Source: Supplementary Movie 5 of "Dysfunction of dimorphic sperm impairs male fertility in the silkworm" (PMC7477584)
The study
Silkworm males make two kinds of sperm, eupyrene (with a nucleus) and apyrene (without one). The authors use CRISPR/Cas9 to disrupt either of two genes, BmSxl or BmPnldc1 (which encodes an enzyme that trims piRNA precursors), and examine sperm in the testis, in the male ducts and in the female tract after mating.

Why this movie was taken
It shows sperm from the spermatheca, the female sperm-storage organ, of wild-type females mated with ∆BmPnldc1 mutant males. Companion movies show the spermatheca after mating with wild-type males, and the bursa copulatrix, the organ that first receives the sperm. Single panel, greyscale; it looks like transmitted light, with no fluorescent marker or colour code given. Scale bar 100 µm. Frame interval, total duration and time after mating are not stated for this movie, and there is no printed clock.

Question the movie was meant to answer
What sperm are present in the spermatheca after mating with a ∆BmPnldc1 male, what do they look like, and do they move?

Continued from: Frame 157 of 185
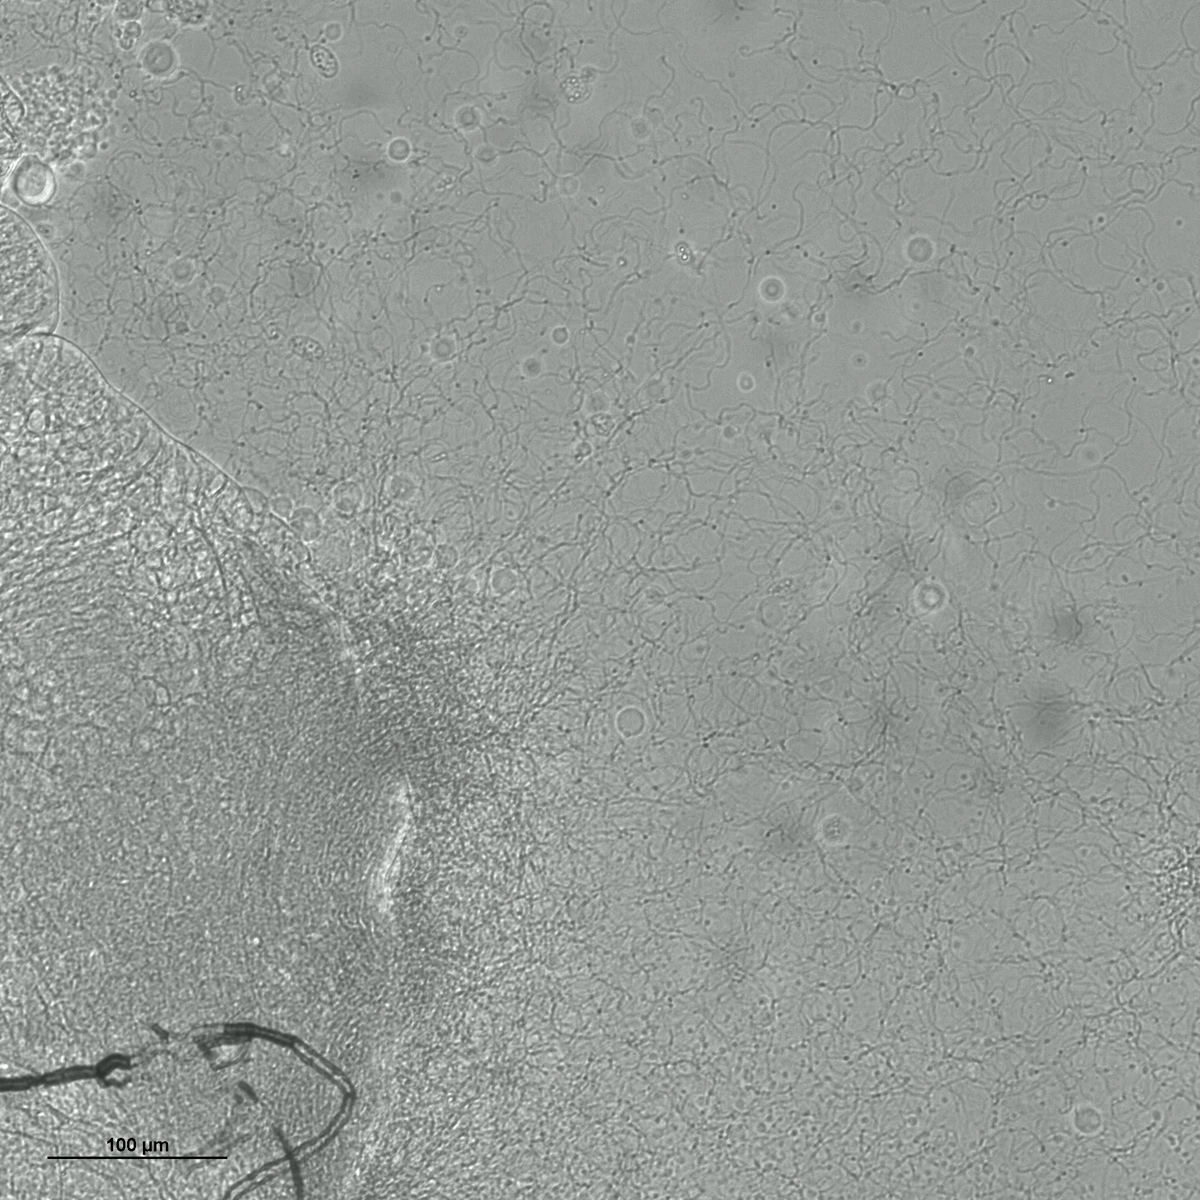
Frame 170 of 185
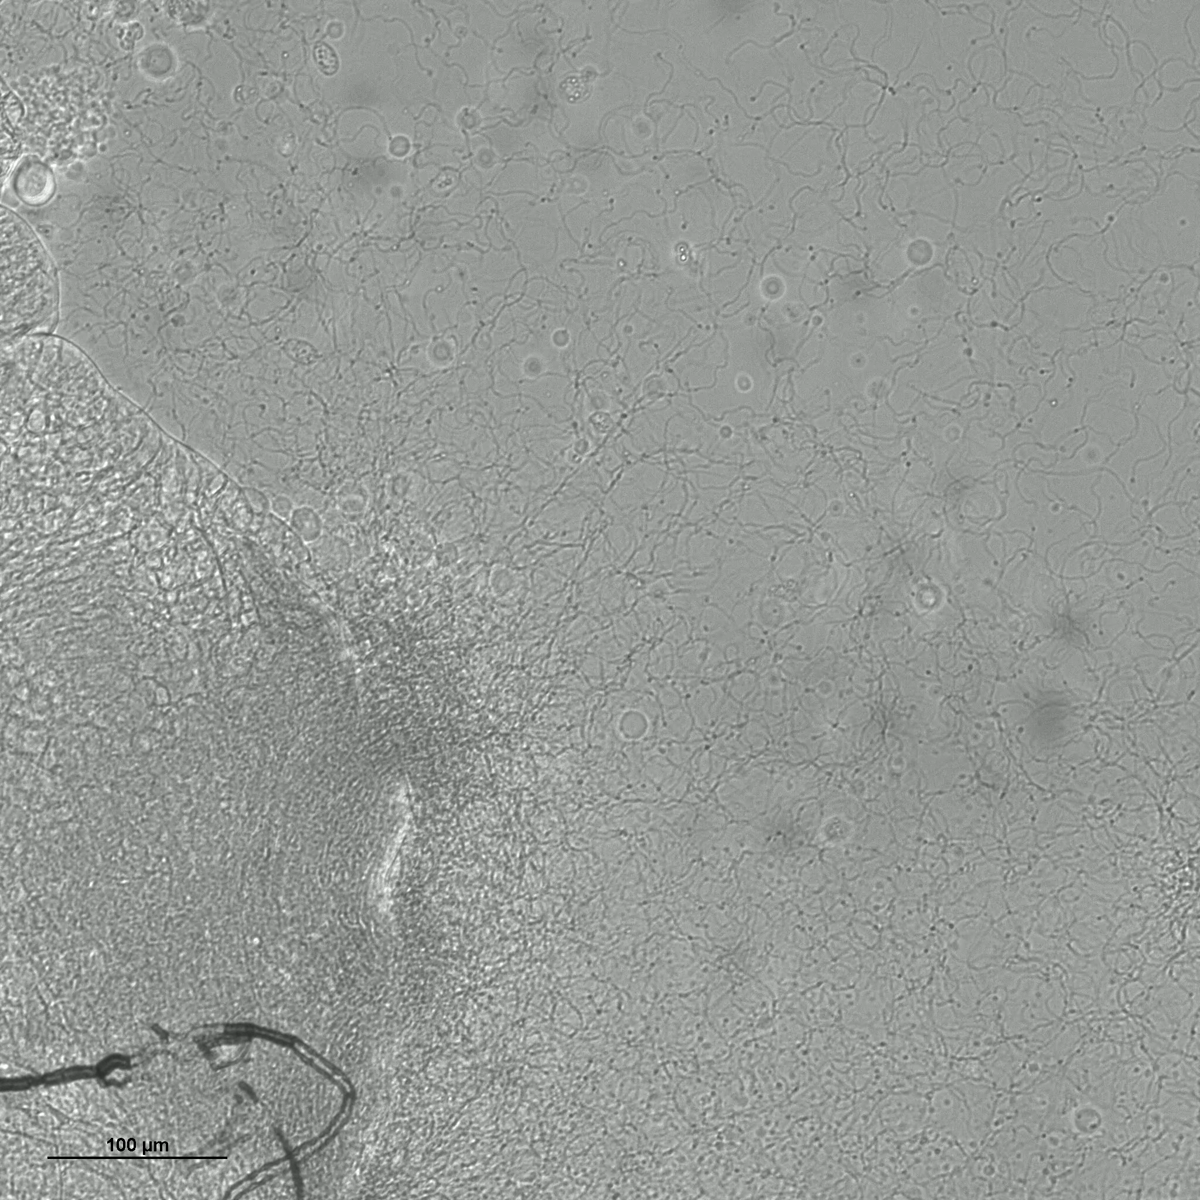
The sperm are still bending in place, and the strand that had thinned beside the pair of small grainy bodies fills in again. Early in this interval its flagella lie as oblique, roughly parallel threads running from those bodies back toward the dense mass, along the same line as before. They persist to the end, though their exact paths keep changing. A strand that thins and fills in on one line suggests that its flagella stay held nearby and are repeatedly drawn together by beating, snagging or weak sticking, although individual threads cannot be traced to prove it.

Most round bodies shift by no more than about 3 µm, and not all in the same direction, so the flagella are reshaped with little transport around them. A knot nearer the organ and a blurred tuft farther out look sharper without moving, at least partly through focus.

The dense mass, far clump and wall hold their places. Motility thus persists without net migration, and sperm type remains unresolved.

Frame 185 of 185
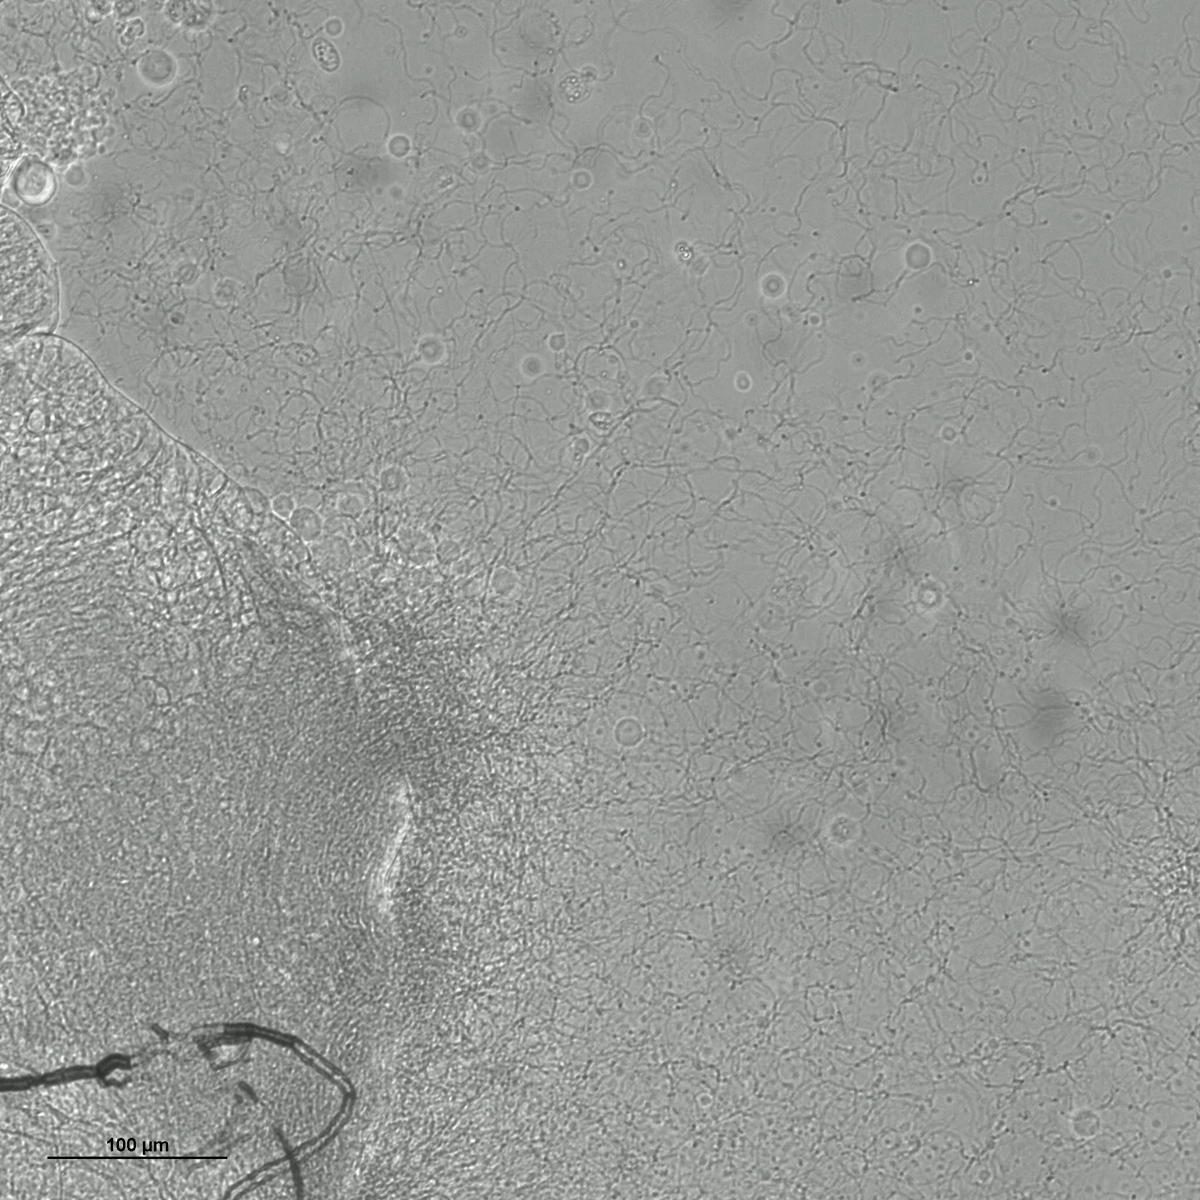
The sperm are still bending in place in the last frame, so motility lasts throughout the recording. The oblique strand beside the pair of grainy bodies lasts to the end: it is darkest early in the interval, then splits partly into two parallel threads beside the bodies, while its length back toward the dense mass stays in place. The star-like knot nearer the organ also loses its radiating form, though focus may contribute. Contacts are thus still being loosened and kept, as expected if beating flagella snag or stick weakly.

One round body near the organ moves about 6 µm, mostly along the wall, others farther out move about 4-5 µm in differing directions, and several stay put, so stirring remains local. The dense mass, far clump and wall hold their places.

Overall, sperm from the ∆BmPnldc1 male reached the spermatheca as mostly loose, motile threads, so losing BmPnldc1 did not prevent storage or axonemal beating in these cells. No long, smoothly curved threads appeared among them. In other work BmPnldc1 loss disrupts eupyrene sperm and keeps their bundles in the testis (PMC8970482), so these motile threads are probably apyrene; a nuclear stain would be needed to prove it.

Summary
After mating, a female silkworm moves sperm from the bursa copulatrix to the spermatheca, where they are stored. Here the opened spermatheca has released many thread-like sperm from a ∆BmPnldc1 male (frame 1). Real times are unknown, because no frame interval or clock is given, and about half of the frames are repeats.

From frames 1-9 to frame 185, free flagella kept taking new curves while the organ wall, tracheae and dense mass held still. Axonemal dynein probably drives this bending, since a current or Brownian motion would hardly redraw the flagella this way. Within about 15 distinct images almost no free thread keeps its course, whereas the texture of the dense mass hardly changes: sperm packed there are nearly still, or stationary tissue hides them. Contacts between free flagella were made and undone. A star-shaped knot far from the organ came apart by about frame 69, while a strand beside a grainy round cell lasted most of the movie, thinning (frames 34, 120, 157) and filling in again (50-56, 162-178). Probably flagella snag or stick weakly, so beating reshapes free segments rather than producing visible net migration.

Over the whole movie several round bodies shifted 10-30 µm in different directions, while others stayed put, with no common direction. Local stirring, perhaps with uneven drift, explains this, and it does not explain the flagellar changes.

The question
Sperm are present in large numbers, as a dense mass beside and within the organ and as single threads around it (frame 1). They look thin, kinked and loose, with no bundles. Many move: their flagella bend in place through frame 185. A few isolated threads keep their curves for long stretches, so not every sperm is demonstrably motile.

The companion movies suggest which type they are. After wild-type mating the spermatheca holds two kinds of thread: thin, kinked, moving ones, and long, smooth, broadly curved ones that change little. Long, smooth, almost still threads also dominate the bursa after mating with ∆BmSxl males, which lack apyrene sperm, so these are probably eupyrene. Here only the thin, kinked, motile kind is seen in the open fluid. The sperm are therefore probably apyrene, as expected if loss of BmPnldc1 disrupts eupyrene sperm and stops their bundles leaving the testis (PMC8970482). Apyrene sperm thus seem able to reach storage and beat without BmPnldc1 and without eupyrene partners. A nuclear stain is still needed to exclude a few eupyrene sperm, and vigour cannot be compared with wild type without frame intervals.

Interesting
1. A clump with radiating flagella, far from the organ, keeps its place within a few micrometres while its filaments rearrange (frames 1-185), yet the smaller star-shaped knot disperses. Sperm may adhere at one end, or be caught on glass or debris. Confidence is high in both histories, low on the cause. High-speed imaging on non-stick glass, with DNA and membrane stains, would test this.

2. Many threads carry small dark dots (all frames). Similar dots occur on thin threads after wild-type mating, so they are probably not a mutant defect. They could be sperm ends, residual cytoplasm or tight bends seen end-on. Confidence is high that dots exist, low on their identity. Electron microscopy and membrane staining would decide.

3. The dense mass shows a curved, aligned texture that stays almost unchanged from frame 1 to 185, whereas released threads cross randomly and move. Confinement may align and quiet stored sperm, or the texture may be folds or muscle of the wall. Confidence is high that it is still, low on what it is. Confocal imaging of labelled sperm in intact spermathecae would test it.

